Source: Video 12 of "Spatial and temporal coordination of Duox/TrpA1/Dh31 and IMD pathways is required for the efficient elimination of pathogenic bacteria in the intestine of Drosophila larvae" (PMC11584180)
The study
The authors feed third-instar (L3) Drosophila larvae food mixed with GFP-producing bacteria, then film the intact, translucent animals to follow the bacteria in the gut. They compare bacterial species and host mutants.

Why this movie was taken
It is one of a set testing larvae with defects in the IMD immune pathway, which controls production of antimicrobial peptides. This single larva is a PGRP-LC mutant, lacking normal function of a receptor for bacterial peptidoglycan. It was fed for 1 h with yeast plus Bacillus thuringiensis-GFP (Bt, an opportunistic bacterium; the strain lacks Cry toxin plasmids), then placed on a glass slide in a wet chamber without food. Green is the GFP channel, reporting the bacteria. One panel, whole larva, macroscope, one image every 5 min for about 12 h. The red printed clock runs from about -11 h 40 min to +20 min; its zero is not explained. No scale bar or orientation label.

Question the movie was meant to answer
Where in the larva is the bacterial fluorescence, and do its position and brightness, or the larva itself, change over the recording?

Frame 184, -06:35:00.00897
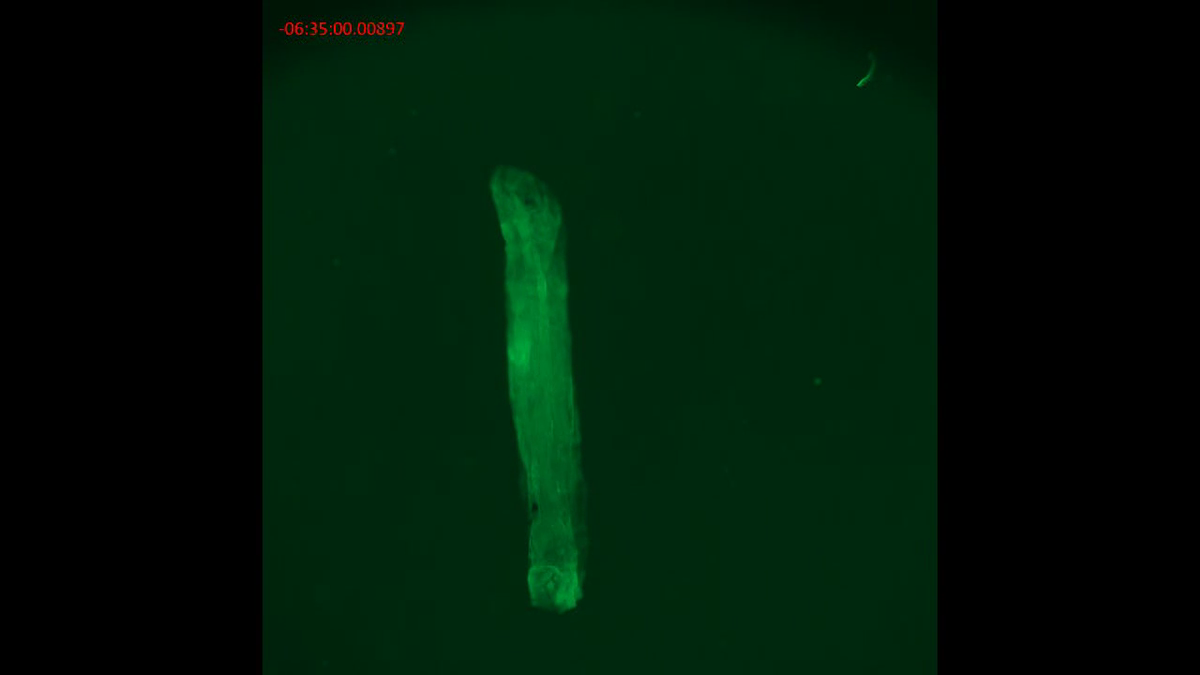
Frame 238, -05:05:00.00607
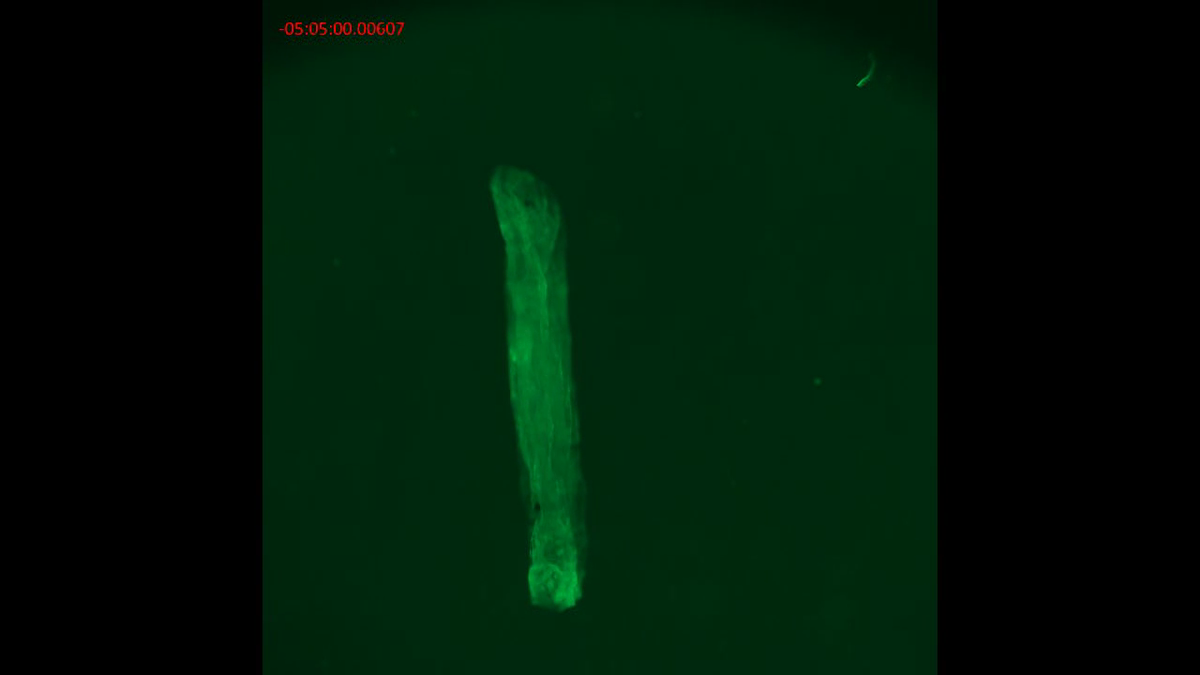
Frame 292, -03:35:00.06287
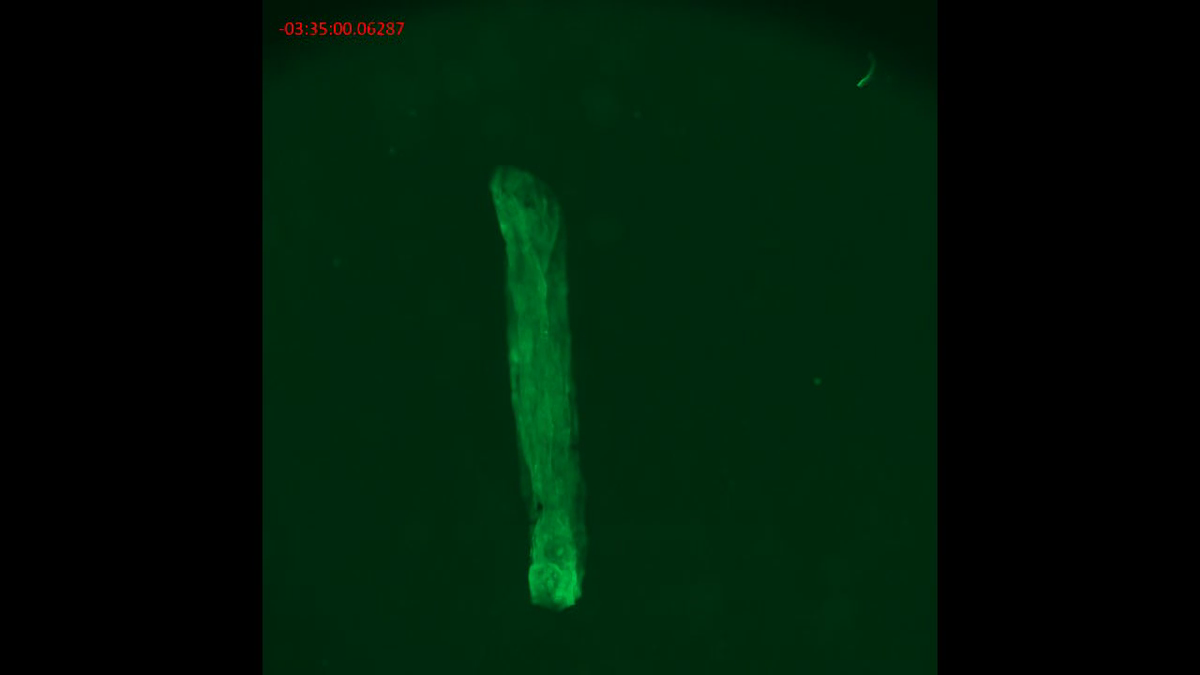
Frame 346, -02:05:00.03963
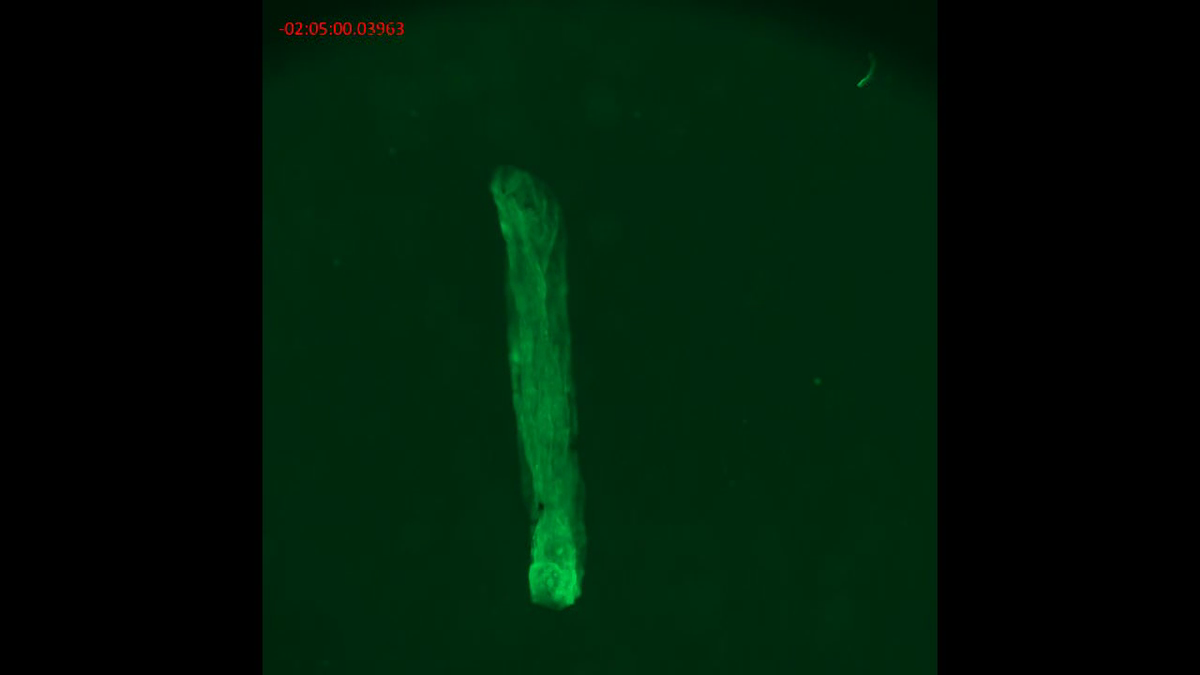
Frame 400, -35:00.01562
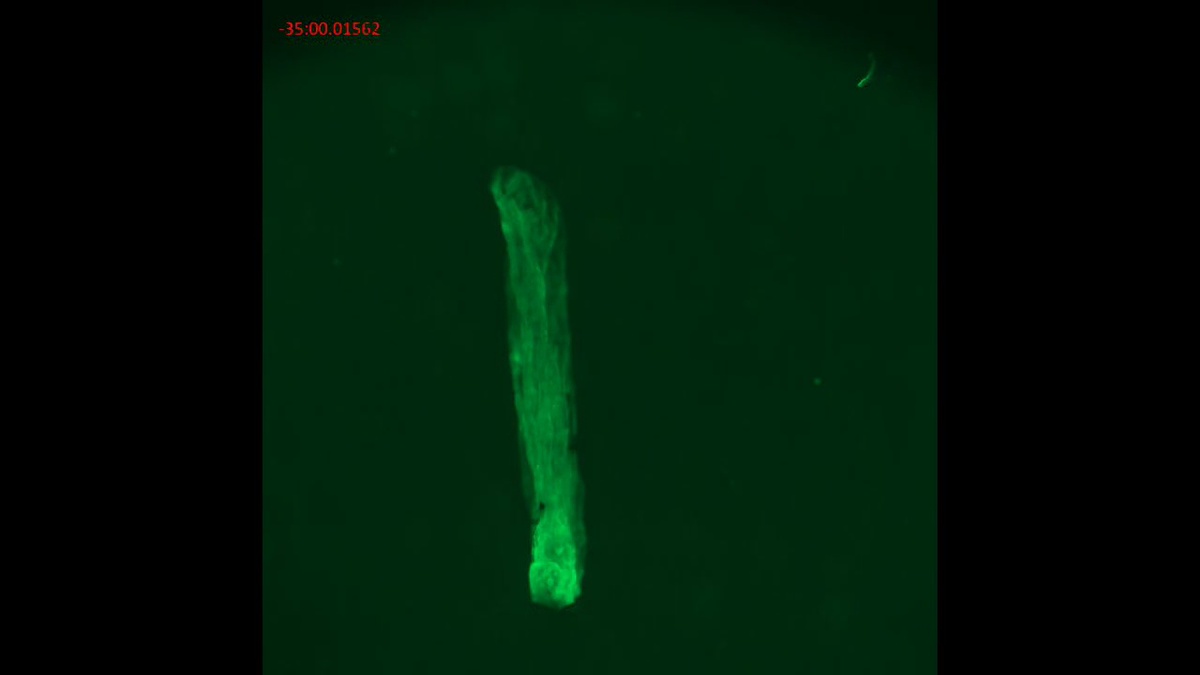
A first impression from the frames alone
A second fluorescence source rises in the rear and extends forward after the larva stops moving, while the original Bt plug fades. Seen: from about -6:30 the segment ahead of the tail brightens, the narrow region in front follows, and the mid-body gains after about -4:00. The front keeps dimming or stays level, so a drift in illumination is unlikely, and the rear gains more than the front loses in the same period. No bolus was seen travelling there. Inference: candidates are (a) low-density Bt, unseen at first, multiplying in dead tissue; (b) autofluorescence from decay; (c) Bt already spread through the body but making fluorescent GFP only where oxygen arrives. GFP chromophore maturation needs oxygen, and larvae take up most of their air through the posterior spiracles, so (c) predicts a tail-to-front order without bacteria migrating. The notes did not consider (c).

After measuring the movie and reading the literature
Tail glow extends forward in a motionless infected larva
In one immune-deficient fly larva fed glowing Bt bacteria, the bright patch in the front of the gut fades after the animal stops moving while a green glow grows in the tail and reaches toward the middle; whether this glow is bacteria has not been tested.

First, what is missing: no larva fed non-fluorescent bacteria was filmed, no rear tissue was plated, and oxygen was not varied. The cause of the rear glow is therefore untested. Two measurements also limit the story. The one Bt-fed control, alive and moving, brightens in the same tail segment, and the detailed forward extension was found in one larva of six.

What is seen is solid. The larva begins with a bright Bt plug in the front of the gut and stops moving after about 1.2 h. The plug fades from about 130 grey levels above background to about 45, no brighter than its surroundings. The segment ahead of the tail begins to rise at 3-4 h, earlier than the first reader noted, and the glow widens toward the middle. Background and a stray fluorescent fibre stay flat, so lamp drift is not the cause.

How the glow moves is less clear. Threshold crossings advance steadily, about 0.04 body lengths per hour, but the half-maximum edge accelerates and the fastest-rising place hardly shifts between 5 and 11 h. The fading plug also delays crossings in the middle. A widening rise is safer than a travelling front. The claim that the rear gains more than the front loses holds from 5.1 h (+32 against -16) but is nearly a balance from 3.6 h (+29 against -27), so redistribution is not excluded.

In the only other Bt-fed IMD mutant, Rel, the plug also fades and the body turns green, rear half before front half, but its rear onsets are nearly simultaneous and its brightest place is mid-body. Of two Ecc-fed IMD mutants, one darkens in the rear and one brightens only at the tip, late.

Growth of Bt that had left the plug is the leading explanation, at about 40%. It fits the gut counts and damaged guts in the paper and Bt's known life in cadavers. Against it, the rises are nearly linear and the control tail glows. Tissue change or autofluorescence is close behind. The oxygen idea is possible but does not predict Rel's mid-body maximum.

The paper prints this timelapse but in the passages read describes only bacteria persisting anteriorly. For this one larva that wording does not fit the last hours. If the glow is Bt, what would be new beyond PMC3325205 is only its place and timing in a fly larva.

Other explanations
(1) Autofluorescence, or tissue shrinking or thickening: about 30%. For: 1 of 1 Bt control shows the tail glow alive (band 10, 23 to 60 by about 2.7 h, then flat); onset here coincides with tissue shrinkage. Against: the control does not extend forward; video 13 darkens. Not excludable without GFP-free larvae.
(2) Redistribution of GFP or bacteria already made: about 15%. For: integrated signal stays within 1422-1772; front loss and rear gain nearly balance from 3.6 h. Against: after 5.1 h the rear gains twice the front loss, and no bolus is seen crossing the middle. Early saturation and unknown gamma weaken any budget.
(3) Oxygen reaching Bt from the posterior spiracles, ripening GFP: about 14%. For: tail-first order here; GFP needs oxygen (abstracts). Against: Rel is brightest mid-body. The poorer square-root fit is weak evidence, since the origin was fixed and the fading plug biases the crossings. No movie varies oxygen, so this is untested.
(4) Lamp, focus or display drift: under 1%.

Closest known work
PMC3325205 (opened by passages), nearest: Bt multiplies in insect hemocoel, kills, and persists in the cadaver. Same: Bt after host death. Left as new: only the position and timing of a rear fluorescence in one fly larva, if it is Bt. PMC5732988 (opened by passages): fluorescent Bt reporters from dead Galleria, by cytometry; no course along the body in the passages read. PMC5027632 (opened by passages): GFP-E. coli injected into mosquito larvae gather at tracheal tufts in the eighth abdominal segment; same rear site, but live host, injection, killing. PMC3720247 (abstract only): anterior-to-posterior blue death fluorescence in C. elegans. PMC11584180: the source, opened.

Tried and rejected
Lamp or display drift (fibre and background flat). A bolus moving down the gut (none seen). A constant-speed travelling front, claimed in my first version, is withdrawn: thresholds are linear but the half-maximum edge accelerates and the place of fastest rise hardly moves from 5 to 11 h. Doubling times: fitted, scattered, not used as evidence for growth. Colour cannot separate GFP from autofluorescence (one green display channel). A check failed for memory and was redone in a check. Video 5 was only viewed, not measured. Searches for tail-first bacterial spread in fly larvae found nothing closer. All 40 calls are used, so no further test was possible.

